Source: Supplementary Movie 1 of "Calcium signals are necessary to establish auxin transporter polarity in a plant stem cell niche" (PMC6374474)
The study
The authors image living Arabidopsis inflorescence shoot apical meristems (SAMs), the stem cell region at the shoot tip that forms flower primordia. They use mechanical stimulation and calcium-blocking chemicals to test how calcium relates to PIN1 polarity and microtubule orientation.

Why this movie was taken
It is part of the basic description of cytoplasmic calcium in the SAM without deliberate mechanical stimulation or a calcium blocker. The SAM expresses R-GECO1, a fluorescent sensor that brightens when cytoplasmic calcium rises. Its intensity is shown in false colour: dark blue is low and magenta is higher. It appears to be a dissected (excised) SAM, since the intact-plant recording is a separate movie. Single panel, 2D confocal time lapse. The printed clock, read as h:min:s, runs from 00:00:00 to 02:46:20; about 500 distinct images imply roughly 20 s between them. There is a scale bar, but its length is not stated.

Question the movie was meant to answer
Does the calcium signal in an unstimulated SAM change over time, and if so, where, how often and for how long?

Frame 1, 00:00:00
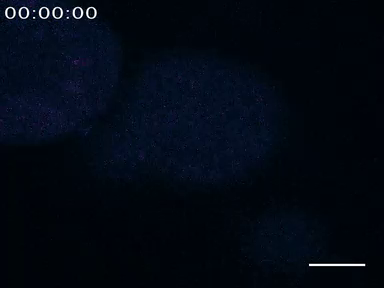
The shoot meristem is probably the broad central dome. The larger dome overlapping it would be an older flower primordium, the low bulge on its flank a younger one, and the faint separate mound another primordium just reaching the focal plane. I infer these identities from shape and arrangement. In the meristem, slowly dividing stem cells at the summit feed the flanks, where auxin, routed by polar PIN1, sets where flowers form.

Plant cells generally hold resting cytoplasmic calcium near 100 nM by pumping it into the wall space, vacuole and ER. Opening channels, some of them stretch-sensitive, lets it surge back until the pumps restore rest. R-GECO1 reports such a surge because calcium-bound calmodulin in the sensor brightens its fluorescent protein. The recording asks whether cells do this without deliberate stimulation, although dissection itself wounds the tissue.

At the start, the meristem appears to be at rest: R-GECO1 is dim and nearly even across the dome, with no cell, patch or front clearly above its neighbours. The older primordium is slightly brighter, with faint specks, but one frame cannot separate higher calcium from more sensor, better focus or detector noise. This gives the baseline against which any transient must be judged.

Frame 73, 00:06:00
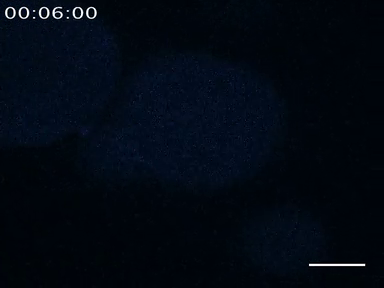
The meristem keeps its calcium near rest over these six minutes: R-GECO1 stays dim and even across the dome, apart from one faint, brief spot on its flank at 1:40, and no front travels. The older primordium changes more. Its slightly raised, patchy signal fades over the first three minutes until it roughly matches the meristem. A fixed difference in sensor amount would not fade like this, so its cells may be pumping calcium back out after a small rise, perhaps one left from dissection or mounting. Bleaching alone should have dimmed the meristem too, but the slightly broader outlines of the meristem and young bulge suggest a focus shift, which could contribute.

One cell or very small group at the older primordium's margin, facing the meristem, then fires the first clear transient. It is faint at 2:00, bright at 2:20 and 2:40, and gone by 3:00. Channels probably opened locally and pumps restored rest within a minute, without recruiting neighbours.

Two tiny specks, at that primordium's edge and where the bulge meets the meristem, stay faintly brighter for minutes. That is too steady for a pulse; they may be cells with sustained calcium, damaged cells or autofluorescence.

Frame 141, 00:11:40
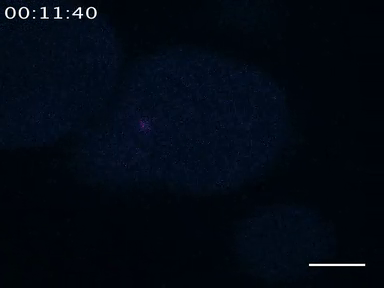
Single cells or very small groups in the meristem now fire brief calcium transients while their neighbours stay at rest, so the quiet baseline is broken without deliberate stimulation. The primordia fire too: one cluster in the separate primordium at 6:40, and one at the older primordium's margin at 9:00 to 9:20. At 9:40, R-GECO1 brightens sharply in one spot near the middle of the meristem, and it is gone 20 seconds later. A cluster in the young bulge, where a fainter rise began nearby at 8:40, stays bright from 9:40 to 10:20. A weak patch extends from it along the adjoining flank and fades, a fainter dome spot appears at 11:00, and by 11:40 a new spot lights up on that flank. Individual peaks thus last from under 40 seconds to about a minute.

Channels probably open locally, and pumps restore rest before calcium spreads widely. Growth-generated tension could open them, but dissection stress remains possible. The bulge and flank signals might be a cell-to-cell relay; the distant central spot suggests a separate start.

The steady speck at the older primordium's edge fades and flickers, but the tissue section is also broadening, so a deepening focus could explain this and autofluorescence is not excluded.

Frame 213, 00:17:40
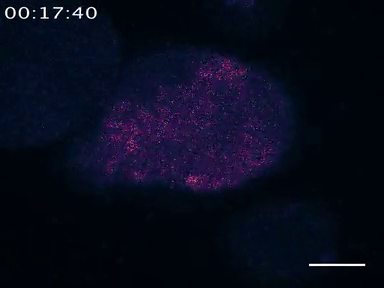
The meristem switches from isolated firing to a tissue-scale calcium wave. Until 14:40, only small clusters on the flank and young bulge brighten. By 15:40, a cluster at the dome's edge fires intensely but is quiet a minute later, while a broader patch on another flank extends inward. By 16:40 R-GECO1 is raised across the centre to the side facing the bulge, and by 17:40 the signal reaches most margins and enters the bulge, while the first flank patch has dimmed.

This suggests a relay: calcium or a released messenger probably opens channels in successive cells while pumps restore rest behind. A faint early patch near the bulge means a second start could have joined it. My earlier view that pumps stop calcium spreading holds only for the isolated transients.

The older primordium stays at rest, arguing against a detector-wide change and suggesting weak coupling across the organ boundary. Part of the dome between them also remains low, including the recently fired edge, perhaps because it is refractory.

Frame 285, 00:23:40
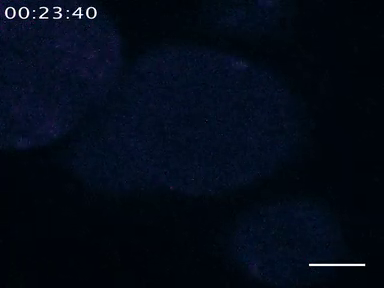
The meristem completes its calcium wave and returns to rest, while neighbouring primordia go through rises of their own. By 18:40 the young bulge fires strongly and R-GECO1 rises in the dome beside the older primordium, as the opposite side dims. By 19:40 activity persists mainly along the dome's late-firing margin. It shrinks to small clusters at 20:40 to 21:00 and is nearly gone by 21:40, so the whole event lasts six to seven minutes although individual regions brighten for only two to three. Calcium pumps and exchangers probably restore rest region by region behind the front.

The low part of the dome was therefore mostly unreached, and any refractory period at its recently fired edge was brief.

The separate primordium brightens from its edges by 18:40, peaks around 20:00 to 21:00 and is nearly back to rest by 23:40. The older primordium rises from 18:00, peaks near 21:00 and is only about half recovered at 23:40, so its earlier quiet does not establish weak coupling. Both trail the dome by about two to three minutes and clear more slowly. These delays fit a signal relayed through tissue below the focal plane, but independent starts or a shared stress are equally possible.

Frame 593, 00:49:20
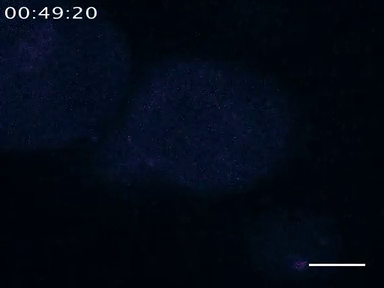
The meristem goes through a second tissue-scale calcium rise, its centre peaking near 42:20, about 25 minutes after the first, so these episodes recur without deliberate stimulation. Before it, single clusters keep firing: in the separate primordium (26:40, 32:20, 34:20), the bulge (28:40, 29:40) and the dome (28:40, 36:40, 38:20). Most last under a minute and none visibly recruits the dome.

The rise then builds slowly. By 40:40 R-GECO1 is patchily raised in the centre and far flank, where one cell lights up as a ring, probably cytoplasm around a calcium-poor vacuole or an excluded nucleus. The centre and far flank lead, the side facing the bulge follows about four minutes later, and the young bulge fires strongly at 46:20 before all fade towards rest by 49:20. This is one slow episode of about nine minutes, weaker and less coherent than the first. Its progression fits a relay, while its scattered peaks suggest several starts or cells differing in excitability.

The older primordium rises from about 47:00 and has a raised patch at 49:20. As before it follows the meristem, modestly favouring a relay. The separate primordium fires only local clusters, also while the dome is quiet, so it can start independently. Sudden narrowing of the section at 26:40 suggests refocusing, so spots across that step are hard to compare.

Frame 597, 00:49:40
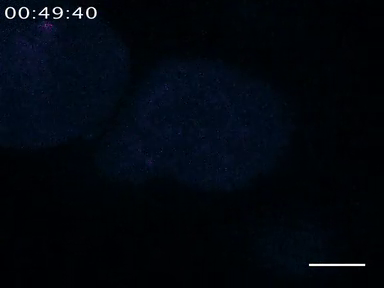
The older primordium starts a new local calcium transient within 20 seconds, at the margin of its diffuse raised patch. Its compact cluster is undetectable at 49:20 and lights up sharply at 49:40, while the patch beside it remains weakly raised. Channels probably opened in a few excitable cells there, perhaps recruited by their active neighbours, though two views cannot establish spread or direction.

The other changes say little about calcium. Between these views the signal drops at once in every organ, and even outside the tissue, where no sensor is present, it falls by more than half. An imaging change, with some refocusing as outlines sharpen, therefore explains most of the meristem's apparent dimming, and no new front is visible. The cluster in the separate primordium also vanishes, but that mound lies partly out of focus and its section shrinks, so whether its cells pumped calcium out in 20 seconds cannot be decided. The older primordium's cluster appears against the general fall, which makes it real activity.

A faint speck where the young bulge meets the meristem is present in both views, as at the start of the recording. A fixed or damaged cell fits that as well as sustained local calcium.

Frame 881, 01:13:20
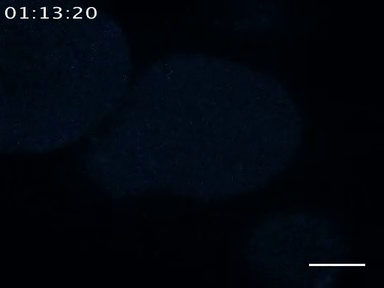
The meristem fires a third tissue-scale calcium rise, its centre peaking at 1:04:40, about 22 minutes after the second, then rests again. Beforehand only small clusters fire, including two on the far flank near 57:20. From 1:03:20 a weak central patch grows, with scattered clusters toward the bulge. By 1:05:20 R-GECO1 is strongly raised across most of the dome, including the far flank, except the margin beside the older primordium and the top flank. Those fire at 1:06:40 as the centre recovers, and the young bulge lights up at 1:07:20 to 1:08:00. This fits a front spreading outward from the centre, with pumps restoring rest behind it and the bulge reached last.

The older primordium rises from 1:07:00, peaks near 1:08:00 and clears by about 1:12:20. Following the meristem a third time fits a relay. The separate primordium does the opposite: it brightens at 1:03:20 to 1:04:00, when little of the dome is raised, and has recovered by the dome's peak. A relay from the visible dome cannot explain that, so an independent start, hidden tissue or a shared trigger must be considered.

The speck at the bulge junction shines steadily from 50:20 to about 1:00 and fades as the section broadens. It therefore probably marks a fixed or damaged cell coming in and out of focus.

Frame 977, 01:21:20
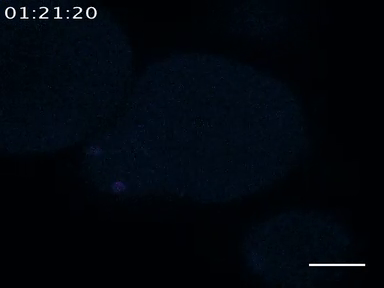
The tissue has returned to isolated firing, while most of the meristem stays at rest for the eight minutes after its third wave. The separate primordium is most active: R-GECO1 rises in a small cluster at its lower margin at 1:13:20, at a second site from 1:13:40 to 1:14:40, at a third by 1:14:40 that is still active near there at 1:16:00, then elsewhere at 1:17:20 and 1:18:40. Each site is active for about 20 to 80 seconds, so different cells probably take turns opening channels and pumping calcium out. Jumps between distant sites fit independent starts better than one front.

In the meristem, a tiny cluster on the far flank fires at 1:16:20 and another on the flank fires intensely at 1:20:00. The second is barely visible 20 seconds earlier and gone 20 seconds later, with no wave following. A strong local rise is therefore not sufficient to recruit the dome; neighbours may be below threshold or still partly refractory. The older primordium, recovered from its own rise, also fires small clusters at 1:14:00, 1:16:20 and 1:17:40. By 1:21:20 the young bulge has two separate spots, a brighter one on its outer margin and a weaker one on the side facing the older primordium.

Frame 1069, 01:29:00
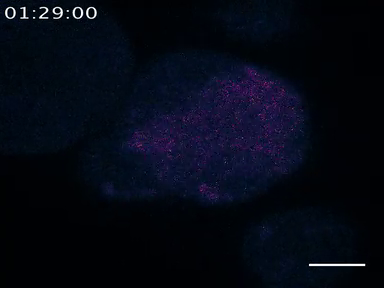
The meristem fires a fourth tissue-scale calcium rise, about 24 minutes after the third, making a slow, roughly 22- to 26-minute recurrence more convincing. The dome rests through 1:25:20. A faint patch appears on its far flank at 1:26:20, and at 1:27:00 single spots fire at the centre and on that flank. At 1:27:40 R-GECO1 rises weakly around the centre, and the patch brightens and expands from there through 1:28:40. By 1:29:00 most of the dome is raised, now brightest near the far flank and toward the young bulge rather than at the centre. The dome thus lights from the centre outward in about 80 seconds, which fits a relay between cells, while separate clusters firing first along the bulge's outer margin and then on the dome's adjoining margin look like independent starts.

The dome beside the older primordium, and most of the bulge, remain low, perhaps not yet reached. Small clusters fire beforehand in the separate primordium (1:24:00, 1:26:20, 1:27:00), the older primordium (1:25:20), the bulge margin (from 1:27:20) and a further mound (from 1:26:40). Excitability may be rising across the tissue, but such firing also occurs between waves, so it need not be the trigger.

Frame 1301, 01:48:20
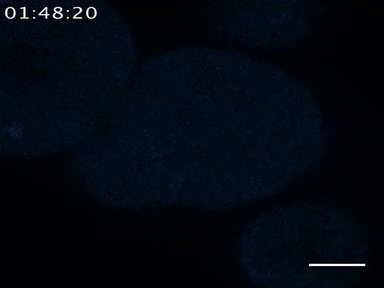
The fourth calcium wave sweeps across the meristem and dies out. The centre and far flank recover first, leaving R-GECO1 raised in a strip along the bulge boundary at 1:30:00 to 1:30:20 while the young bulge beyond it is still low. The boundary side stays active, and the bulge fires strongly from 1:32:00 to 1:33:20, about three minutes after the dome beside it first rose. The previously low dome beside the older primordium rises meanwhile, so these regions were late, not unresponsive. A front pausing at the organ boundary fits a relay that crosses poorly coupled or less excitable boundary cells. The cluster on the dome's outer margin is active at 1:29:00, dark soon after and active again near 1:32:20, showing repeated firing.

The separate primordium rises broadly near 1:31:20, before the bulge. The older primordium follows weakly, peaking near 1:34:40, its fourth rise after the meristem, though shared stress still fits.

The meristem then rests through 1:48:20 while single clusters fire in every organ: the bulge margin (1:36:20, 1:45:00), the separate primordium (1:42:00), and one site in the older primordium at 1:39:20 to 1:40:40 and again from 1:47:00 to 1:48:20. That cell or group may be unusually excitable. None visibly recruits the dome. No fifth wave appears about 20 minutes after the fourth, still within the earlier spacing.

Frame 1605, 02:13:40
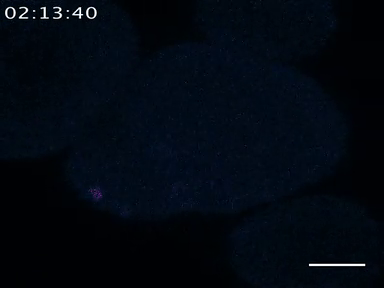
The meristem fires a fifth tissue-scale calcium wave, about 24 minutes after the fourth, so the slow recurrence continues. It starts on the far flank at 1:50:40 and crosses the dome toward the young bulge by about 1:53:20, with the far side recovering behind it. R-GECO1 then stays high in a narrow strip along the bulge boundary until about 1:56:00, and only at 1:57:20 to 1:59:20 does the bulge itself rise, about four minutes after the dome beside it. Boundary cells probably slow the relay. The bulge's outer margin nevertheless fires an intense cluster at 1:52:40, ahead of the main rise, so its cells can also start independently.

The older primordium rises almost all at once near 1:53:00, peaks by 1:53:40 and is still partly raised at 1:56:40. It follows the meristem a fifth time but fires well before the nearer-lying bulge, so the order is not simply one front moving outward through this plane; a route through deeper tissue or a shared trigger would fit.

The dome then rests. A speck at the bulge junction recurs or persists through about 2:11, fitting sustained entry, repeated firing or a fixed bright cell. At 2:13:40 a cluster fires at about the same bulge-margin site as at 1:52:40, so some cells there may be unusually excitable. No sixth wave is visible 21 minutes after the fifth. The dome's section has widened by roughly a tenth, probably because a deeper plane is imaged; lateral growth alone would rarely be so fast.

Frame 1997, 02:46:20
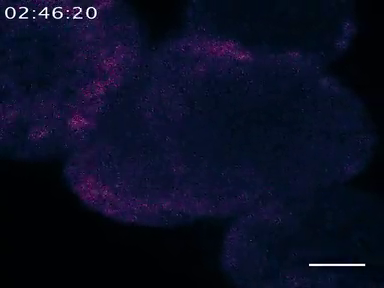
The meristem fires two more tissue-scale calcium waves, and the recording ends before the second has cleared. The sixth begins as an elongated patch at the dome's centre at 2:15:20. R-GECO1 peaks there at 2:17:00, then rises as a ring at the margins and bulge boundary while the interior dims. The young bulge stays low until about 2:18:40 and fires strongly at 2:19:20. The older primordium and the mound against the dome's edge also peak at 2:18:40 to 2:19:20. By 2:22:40 only weak signal remains, and the dome rests from about 2:24 to 2:38.

The seventh starts instead on one flank margin at 2:39:40, joins a central patch by 2:41:00 and reaches most of the dome by 2:43:00, with the bulge again low behind a clear edge. From 2:45:00 the bulge lights up and the older primordium strengthens from about 2:44:20, both bright at 2:46:20 as the centre recovers. The centre peaks are 25 to 26 minutes apart, so the rhythm holds though the starting site changes.

Organ boundaries probably delay the relay rather than block it. The signal hugs the margins late in both waves because the interior fires and recovers first, which fits an outward-moving front. This section is probably deeper and margins may also be optically favoured, but the sixth wave's bright early centre shows the interior can be seen.

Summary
Cells of the shoot meristem hold cytoplasmic calcium low. From time to time, channels probably open and pumps then restore rest. The movie shows two kinds of activity. From the first minutes, single cells or small clusters brighten briefly, usually without recruiting the dome. Tissue-scale rises also sweep the meristem, peaking at its centre near 17:00, 42:20, 1:04:40, 1:28:20, 1:52:20, 2:17:00 and 2:43:00. Each begins at the dome's centre or on its far flank, and the young bulge rises late. The older primordium follows the dome's centre by about one to six minutes. This fits a relay slowed at organ boundaries, but the separate primordium rose before the dome in the third wave, so shared triggers or hidden tissue may also act.

At 49:40 the signal drops at once everywhere, even outside the tissue, so dimming across that step is not calcium. Sudden narrowing of the section (26:40, 46:00) suggests refocusing, and the later broadening a deeper plane. Two steady specks come and go with focus and are probably not transients. The recording ends with the seventh wave still fading.

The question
Yes: calcium changes without deliberate stimulation. Seven waves cross the dome, 22 to 26 minutes apart (mean 24). A given region usually stays raised for about two to three minutes, longer in the weak second wave, and a wave takes about five to nine minutes to cross and clear the dome. Isolated clusters usually last under a minute and occur in the meristem and primordia without evident rhythm.

The movie answers clearly whether and how often waves occur, and where they first appear in this plane, but not whether they start deeper. The study's intact-plant movie also shows dome-wide rises, near 31, 46, 60 and 77 minutes and weaker ones later, so excision is not required. Its lanthanum movie shows no waves in an hour, which fits a need for calcium channels.

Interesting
1. The waves recur with surprisingly regular spacing. This could reflect slow recovery of channels or calcium stores, or a pacemaker. I am confident of the rhythm in this sample, but not of its cause; spacing in the intact plant was shorter, roughly 14 to 20 minutes. Stimulating at different times after a wave would test for a refractory period.

2. The front seems to pause at the organ boundary. In the fourth and fifth waves a strip of dome cells along the bulge stays bright, and the bulge fires three to four minutes after the dome beside it. Boundaries may slow a relay; I am fairly sure of the delay and unsure of the mechanism. In leaves and cotyledons, wound waves did not need open plasmodesmata and were attributed to amino acids spreading through the wall space and opening a glutamate-receptor-like channel (PMC9586480). Fast three-dimensional imaging, with plasmodesmata closed, that channel removed or the boundary ablated, could separate the routes from shared stress.

3. Strong local firing often fails to spread, as at 1:20:00, and some sites, such as the bulge margin and one spot in the older primordium, fire repeatedly. Cells may differ in excitability or need several active neighbours. I am moderately sure, given focal drift. A ratiometric calcium sensor with cell tracking, plus single-cell stimulation, would test this.

